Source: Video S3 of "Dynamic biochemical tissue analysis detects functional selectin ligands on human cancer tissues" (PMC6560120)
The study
The authors perfuse 10 µm polystyrene microspheres coated with a selectin, antibody or control protein ("probes") over fixed, deparaffinised human tumour sections in a parallel plate flow chamber, to test for molecules on the tissue that bind selectins under flow.

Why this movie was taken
It belongs to the specificity controls of Fig. 2, on colon signet ring cell carcinoma from a 22-year-old patient. The supplement's two lists disagree on the condition: the detailed legend says probes coated with human IgG (control protein), which is more likely; the short list says P-selectin probes with 10 mM EDTA (removes the calcium selectins need) introduced at 15 s. Single greyscale transmitted-light view, no fluorescence. Probes are the dark circles; the stationary background is the tissue section. Fig. 2 conditions: wall shear stress 0.50 dyne/cm², 250,000 probes/mL. The analysis videos were captured at 10 frames per second, but the time between frames in this file is not stated. No clock or scale bar; the probe diameter gives an approximate scale.

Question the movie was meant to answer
How do the probes behave over the tissue under flow in this control condition, and do any of them interact with the surface?

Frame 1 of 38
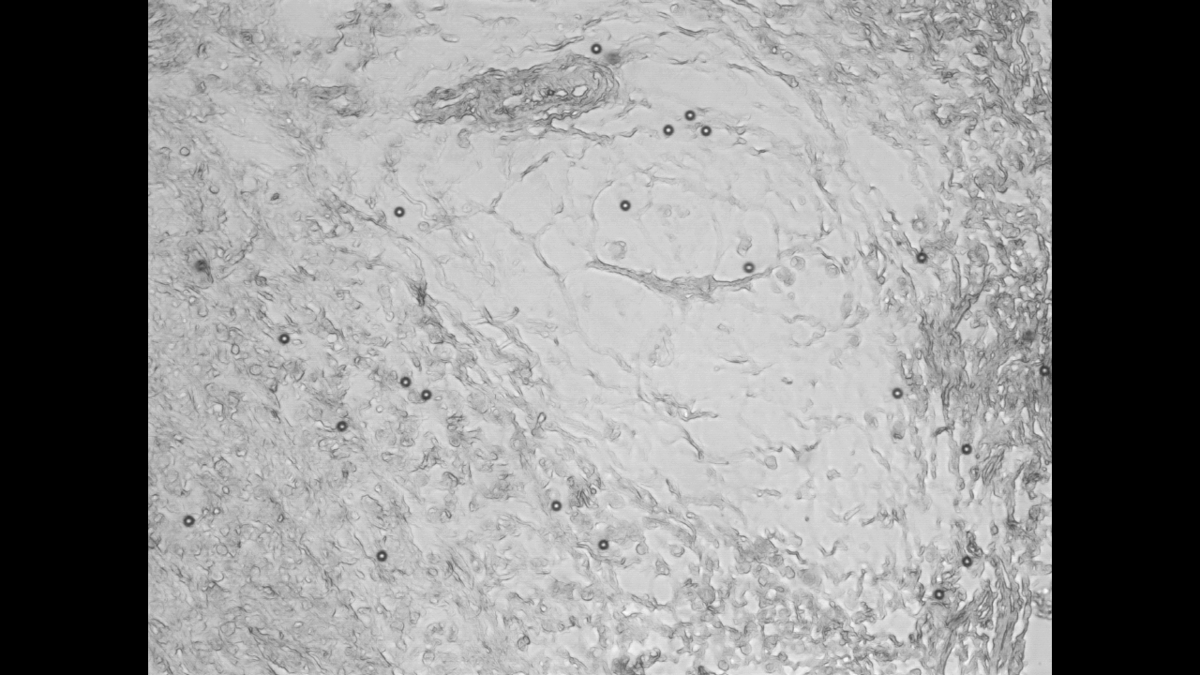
This is a cell-free adhesion test: fixed colon signet ring cell carcinoma forms the floor of a flow chamber, and protein-coated microspheres stand in for circulating cells. In living vessels, selectins on endothelium, platelets or leukocytes grip sialylated, fucosylated glycans such as sialyl Lewis x through a calcium-dependent lectin domain. Their bonds form and break fast enough to let cells tether and roll under shear. Signet ring cells are typically packed with mucin, a common scaffold for such glycans, so the tumour is a plausible ligand source. Here the probes most likely carry human IgG, which lacks that lectin domain; if they are instead P-selectin probes in EDTA, loss of calcium should disable binding. Either way, the test is whether contact alone can hold a probe.

The section shows cell-rich, fibrous tissue flanking a pale, sparsely cellular region crossed by thin strands, probably mucin or loose stroma, with a thick-walled structure beside it that is probably a small vessel. About twenty probes, mostly single, lie over both dense and pale areas without obvious preference. Their similarly sharp rings suggest that they have settled to near the tissue surface, but one frame cannot separate drifting probes from rolling or arrested ones.

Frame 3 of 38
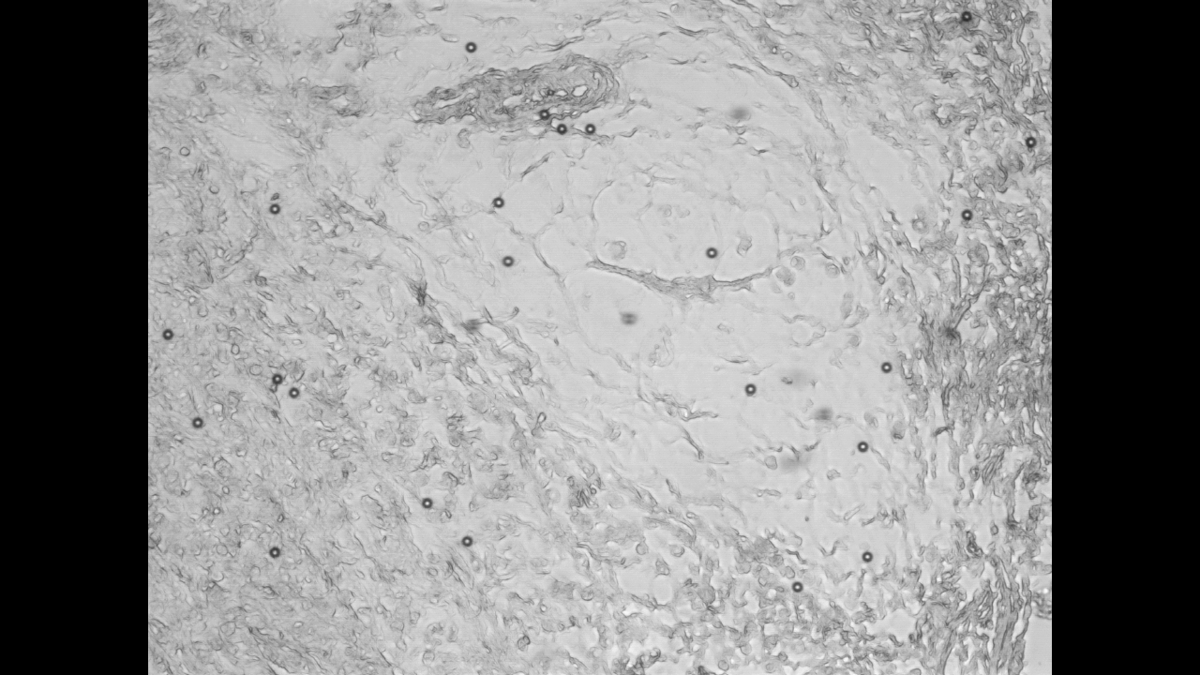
Flow is carrying the probes across the tissue without any visible capture. The section stays fixed, while every sharp probe from the first frame that can be followed has moved downstream along almost straight, parallel paths, most by roughly 9 to 14 probe diameters. None has stopped, which argues against arrest, although this sampling could miss brief tethers.

Speed probably reflects height in the shear gradient, where fluid moves faster farther from the wall. Two probes over the pale region covered about twice the usual distance, while a neighbour there kept to the slower pace, as did many over dense tissue, so tissue type alone does not explain the difference. One of the three probes near the presumed vessel overtook another. Blurred probes are probably higher in the stream. The second step was about double the first for nearly all probes, pointing to uneven sampling or a shared flow change rather than individual bonds breaking.

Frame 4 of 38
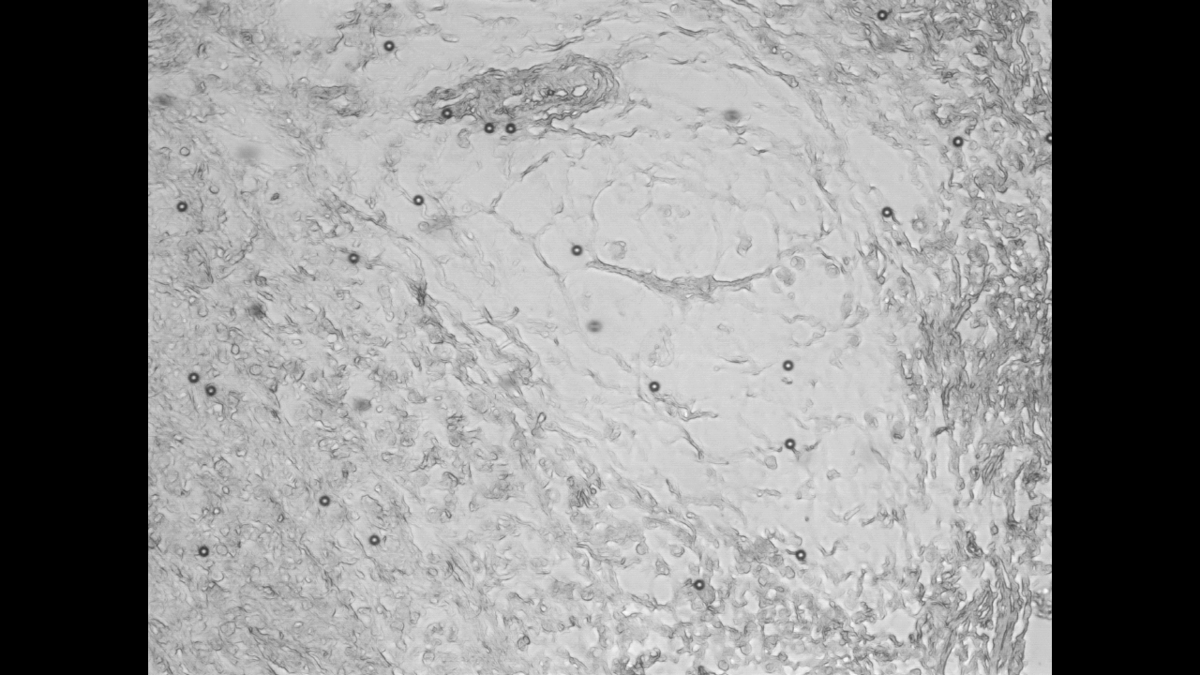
The probes are still being carried by the fluid and not by bonds to the tissue. Each sharp probe that remains in view has moved about 6 to 9 diameters downstream, apart from two that went about 12 to 14; two near the downstream edge have left, and one is entering. None stayed in place or lagged far behind, as an arrested or strongly held probe would.

The two fast probes are most likely those noted earlier. One left the pale region for dense, cellular tissue while covering about 14 diameters, which supports its height in the shear gradient, rather than the tissue beneath, as the source of its speed. The slowest probes are scattered over both pale and dense areas, so no patch is obviously retarding them. A close pair over dense tissue kept its spacing, while the leader of the three near the presumed vessel pulled ahead. Small drag from weak contact or surface roughness cannot be excluded.

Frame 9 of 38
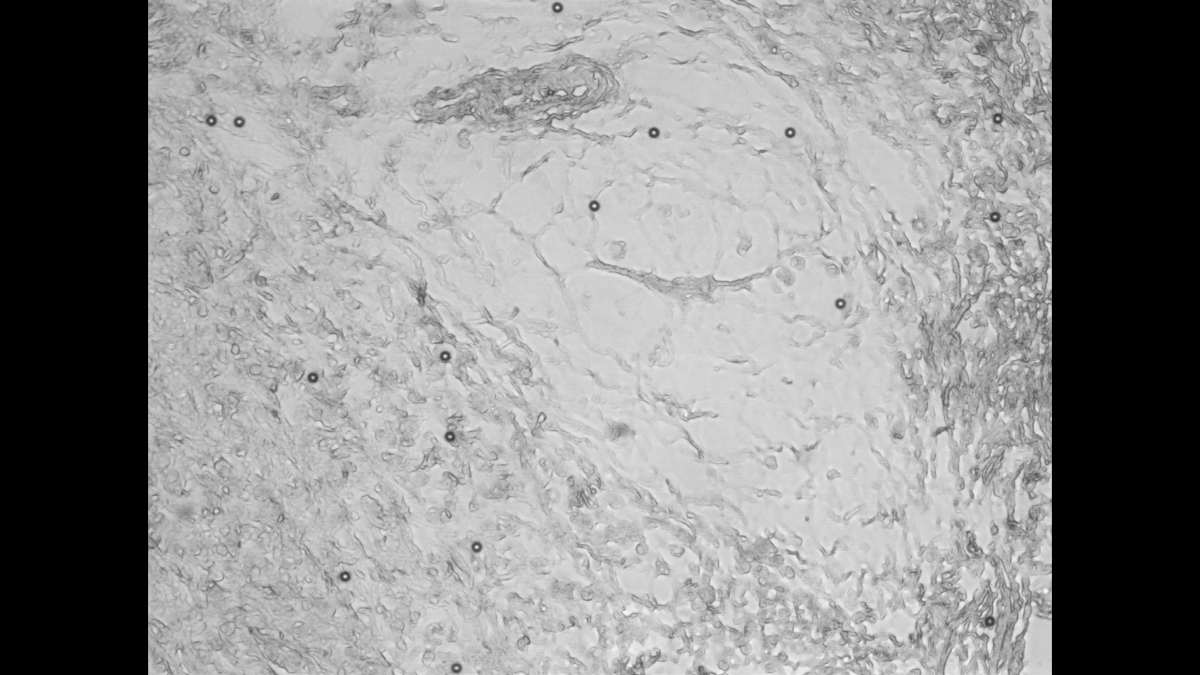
The probes keep travelling with the stream, and the tumour section holds none of them. Every sharp probe from the previous note has either left downstream or moved roughly 21 to 31 diameters, and none pauses on the mucin-like region, the dense tissue or the presumed vessel.

The quicker sharp probes are slowing, probably because they are sinking. Those covering about 8 diameters per full step near the start of the movie are down to about 5.5 to 6, while most of the slower ones change little. A weaker flow should slow all alike, whereas settling deeper into the shear gradient slows the higher ones until they reach the pace set close to the wall. If so, gravity is delivering more probes to where they could touch the surface.

A slightly defocused probe crossing the pale region goes about three times as fast as the sharp ones, which strengthens the case that height sets speed. The slowest probes advance steadily, without the stop-and-go motion expected of selectin bonds forming and breaking; weak nonspecific friction remains possible.

One step was about half as long for nearly all probes, fast and slow alike, so uneven sampling or a brief flow change explains it better than adhesion.

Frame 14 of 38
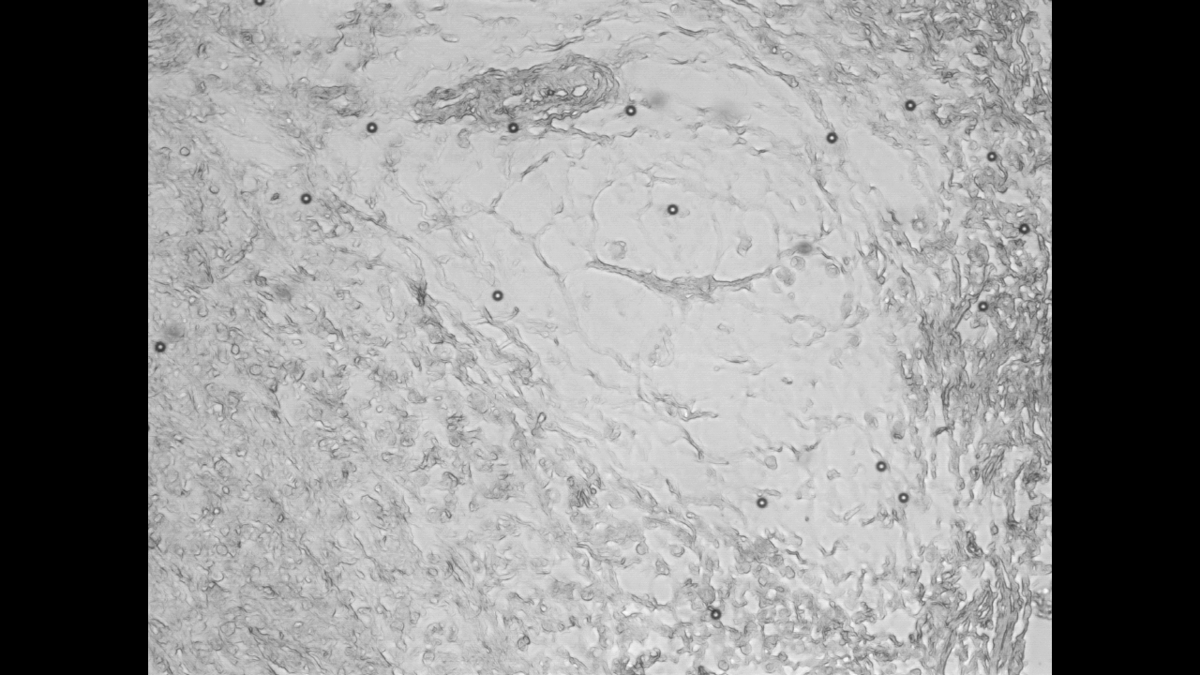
The tumour section still captures no probes. All nine probes from the previous note that remain in view have travelled about 23 to 30 diameters downstream, and the rest have left. Two passing the lower edge of the presumed vessel kept an even pace and nearly constant spacing, so neither its wall nor the mucin-like area gripped them.

Individual speeds were not all constant, but they do not sort simply by tissue. One probe started slowly over the lower dense upstream tissue, at about 4.3 diameters per full step, and reached about 5.6 as it moved on. This qualifies my earlier view that no patch retards probes. The largest gain came at the opposite boundary: a probe rose from about 5 to nearly 8 as it passed from the pale region onto the fibres downstream. Another left dense tissue at an unchanged pace. The fastest sharp probe lost speed steadily, from about 7 to 6, while crossing from dense margin to pale region, as expected if it was sinking. Uneven tissue relief and settling probably both change each probe's clearance and wall drag; brief nonspecific friction is possible, but none stopped.

All tracked probes again shared one half-length step. Its recurrence favours uneven sampling over adhesion.

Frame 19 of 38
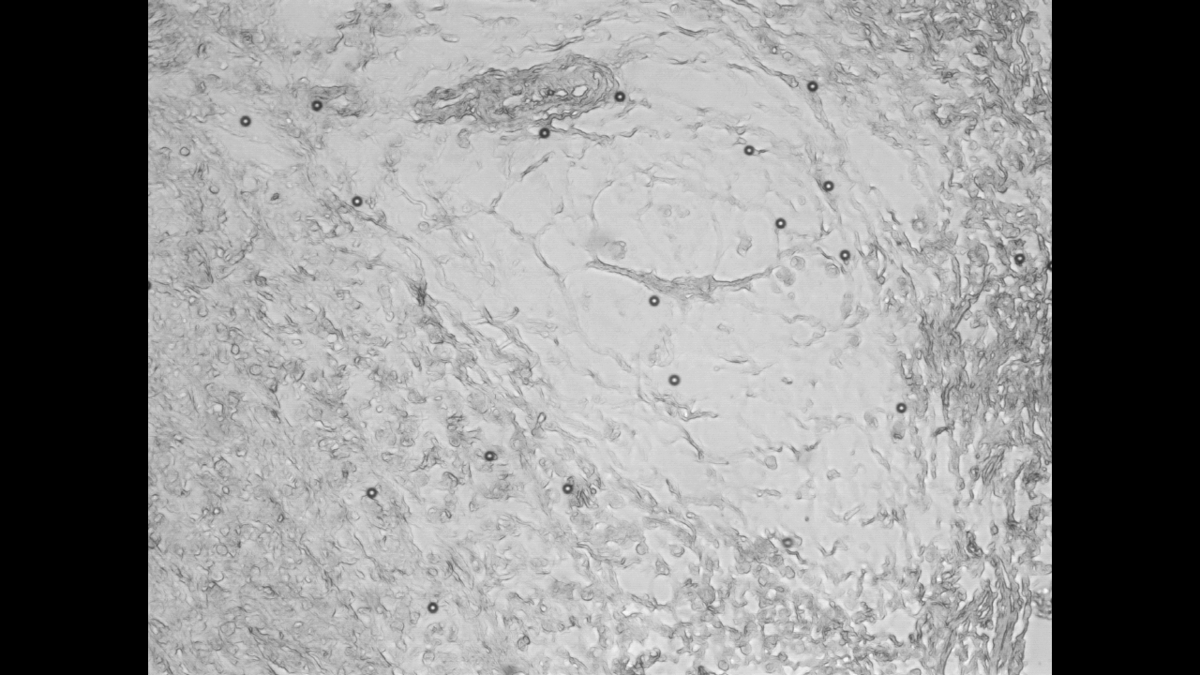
The tumour section still holds no probe: all eleven from the previous note that remain clearly in view have moved about 22 to 36 diameters downstream, and the rest have left. One crossed directly over the presumed vessel at an almost constant pace, so contact with its wall, if any, formed no lasting bond.

Two of the quicker probes passed from the pale region onto dense, cell-rich tissue without slowing. A sharp newcomer went about twice the usual speed over dense and pale areas alike. These weaken the idea that dense tissue retards probes and favour height above the surface. One probe still sped up by about a quarter on leaving dense tissue while its neighbour did not, consistent with local relief changing clearance.

A third shared half-length step makes uneven sampling more likely still. One sharp probe newly seen over the lower dense tissue lacks a traceable path, so its motion cannot yet be judged.

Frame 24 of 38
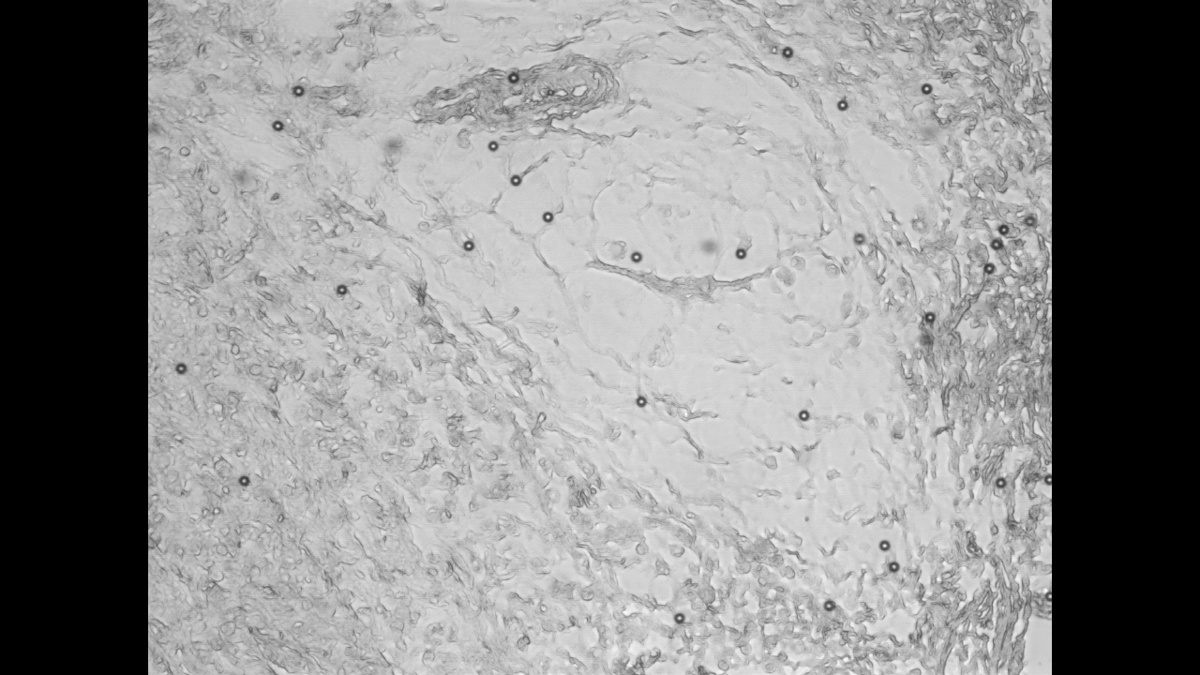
The stream still carries nearly every probe, but the tissue is now holding one back. A probe at the upstream edge, beside the lower dense tissue, has inched into view as a growing dark sliver, advancing less than one diameter over several frames while others went more than 20. Edge clipping hides how long it has been there. Snagging on raised tissue or weak nonspecific contact is likelier than a selectin bond in this control.

A second probe, just downstream over the same dense cells, was slowed without stopping. It dropped to about 2 diameters in one step, when most made about 5, and swung sideways by more than half a diameter, then picked up to about 4. That fits a probe steering round local relief.

The other sharp probes I can follow moved about 20 to 43 diameters. The probe over the lower dense tissue whose path was unclear last time was swept out at nearly three times the typical speed, so this area does not slow every passer-by. Over the mucin-like region one probe overtook a slower neighbour without either pausing. Another crossed the presumed vessel without being held.

A close group has arrived over the dense upstream tissue, moving rather slowly in its last step. The shared half-length step appears again, as expected of uneven sampling.

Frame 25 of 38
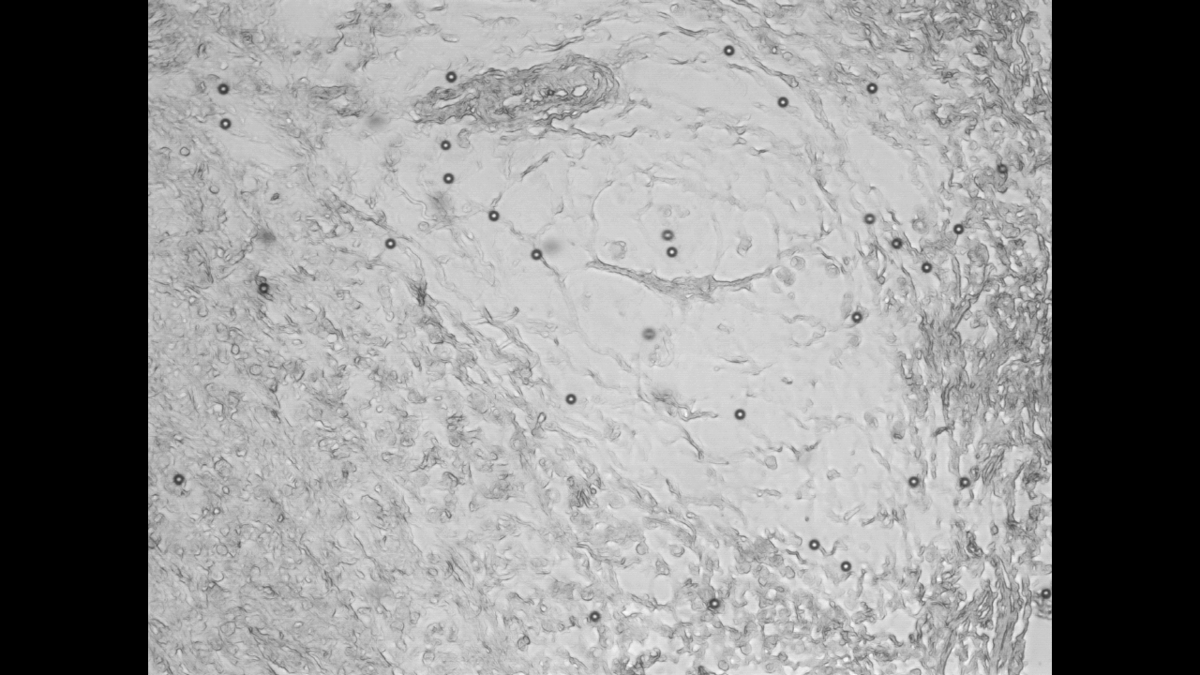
The tissue still holds back one probe while the stream carries the others onward. At the upstream edge, beside the lower dense tissue, the probe that inched into view has moved by less than half a diameter, while most others advanced about 4 to 9. Its small movement was almost as much sideways as downstream. Flow alone would carry it straight, so raised tissue is probably deflecting it, perhaps with weak nonspecific friction; one step does not show a selectin bond.

The close group over the dense upstream tissue was not trapped. Its members have spread apart, travelling from about 4 to 15 diameters across the same region, which fits different heights above the surface, with local relief possibly slowing the last. A slightly defocused probe also overtook a sharp one over the mucin-like area, covering about 17 diameters against 6. No other sharp probe that stayed in view stopped.

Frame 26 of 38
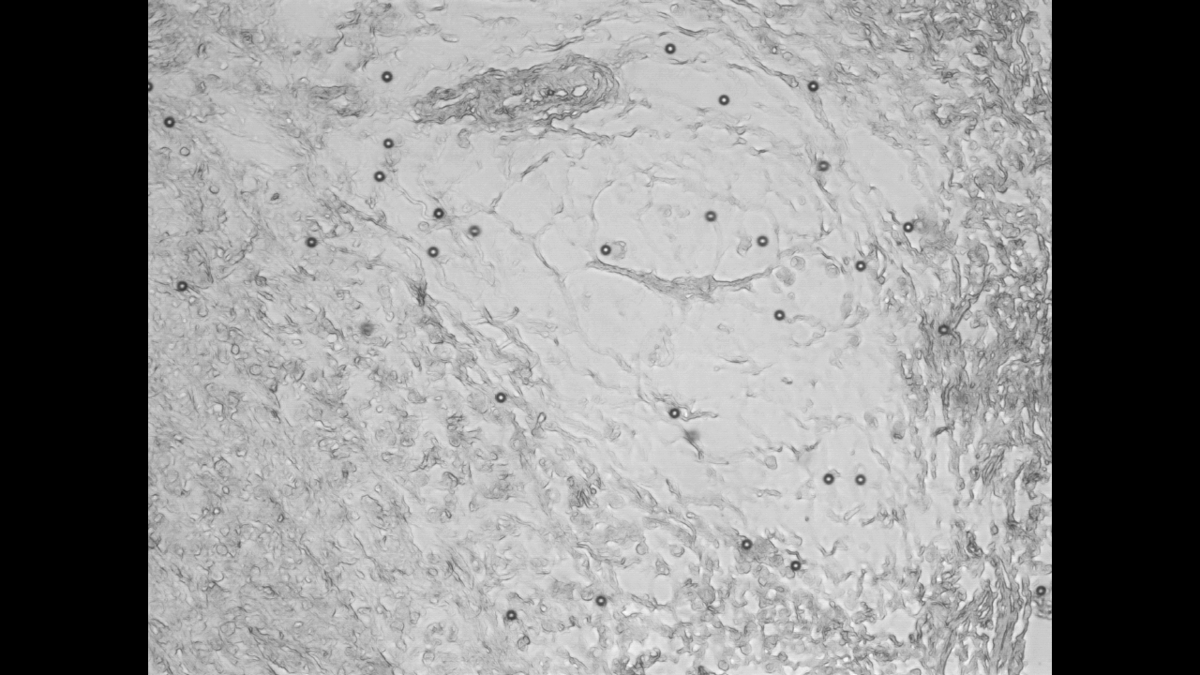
The tissue keeps slowing one probe severely without quite stopping it. The probe beside the lower dense tissue has crept another half diameter or so, again diagonally to the stream, while typical probes covered about 4 to 7. It has moved this way ever since it inched into view, so the hold is better called creeping than arrest. A sideways component suits a probe pushed along a raised edge better than slow rolling on bonds, which would normally follow the flow; weak nonspecific contact may still add friction.

No other sharp probe that stayed in view is held. The former close group keeps dispersing: its slow member advanced about 3.5 diameters, while two others went about 11 and 14 from the dense margin into the mucin-like region. Below them, a trailing probe leaving dense tissue gained on its neighbour, and neither stopped. These differences still fit varied heights in the shear gradient, so the creeping probe looks like a local exception rather than widespread adhesion.

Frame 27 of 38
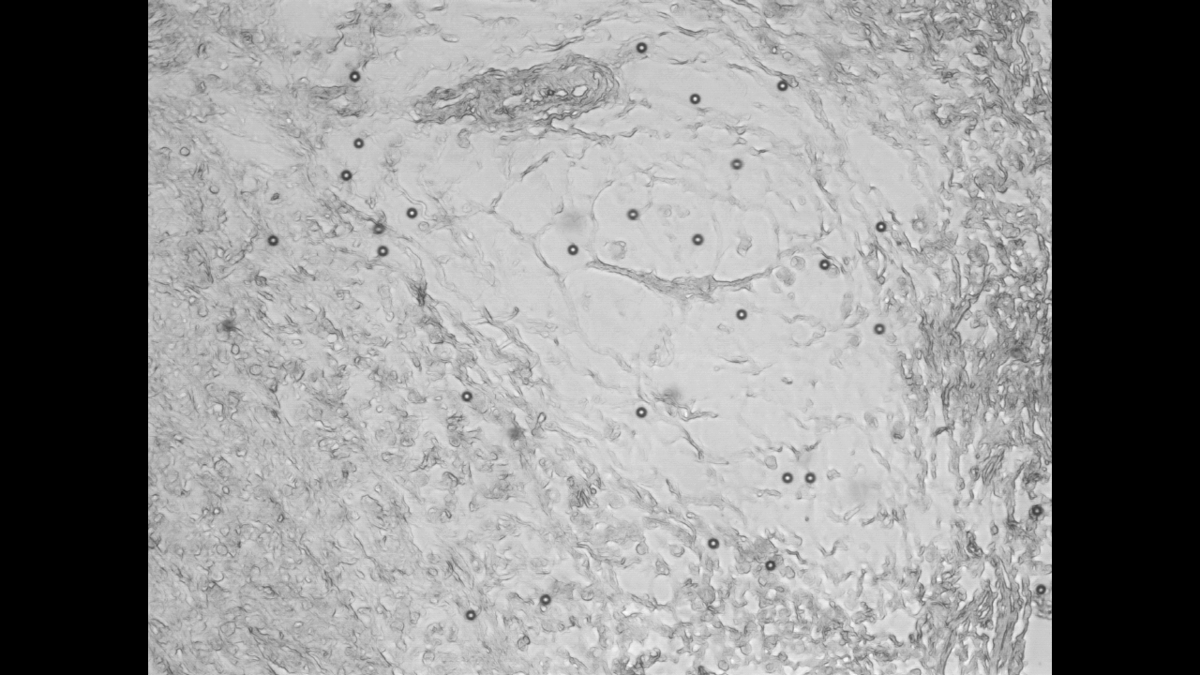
The tissue now holds one probe almost still while the stream carries every other sharp probe that stays in view. The creeper beside the lower dense tissue moves only about a tenth of a diameter, sideways, while typical probes advance about 2 to 3 diameters. That is roughly half the previous step for fast and slow probes alike, matching the recurring short interval, so slow creep would also be hard to see. Having inched along for several frames already, it has at least paused, as a probe wedged against uneven tissue might. Snagging or nonspecific protein contact remains more likely than a selectin bond.

The other probes still behave as free particles at different heights. Two slightly defocused ones move about 7 to 8 diameters, and one of them overtakes two sharp neighbours at the dense margin without stopping. In the pair over the lower pale region, the trailing probe closes on its leader while both keep moving. The hold remains isolated, with no sign of widespread adhesion.

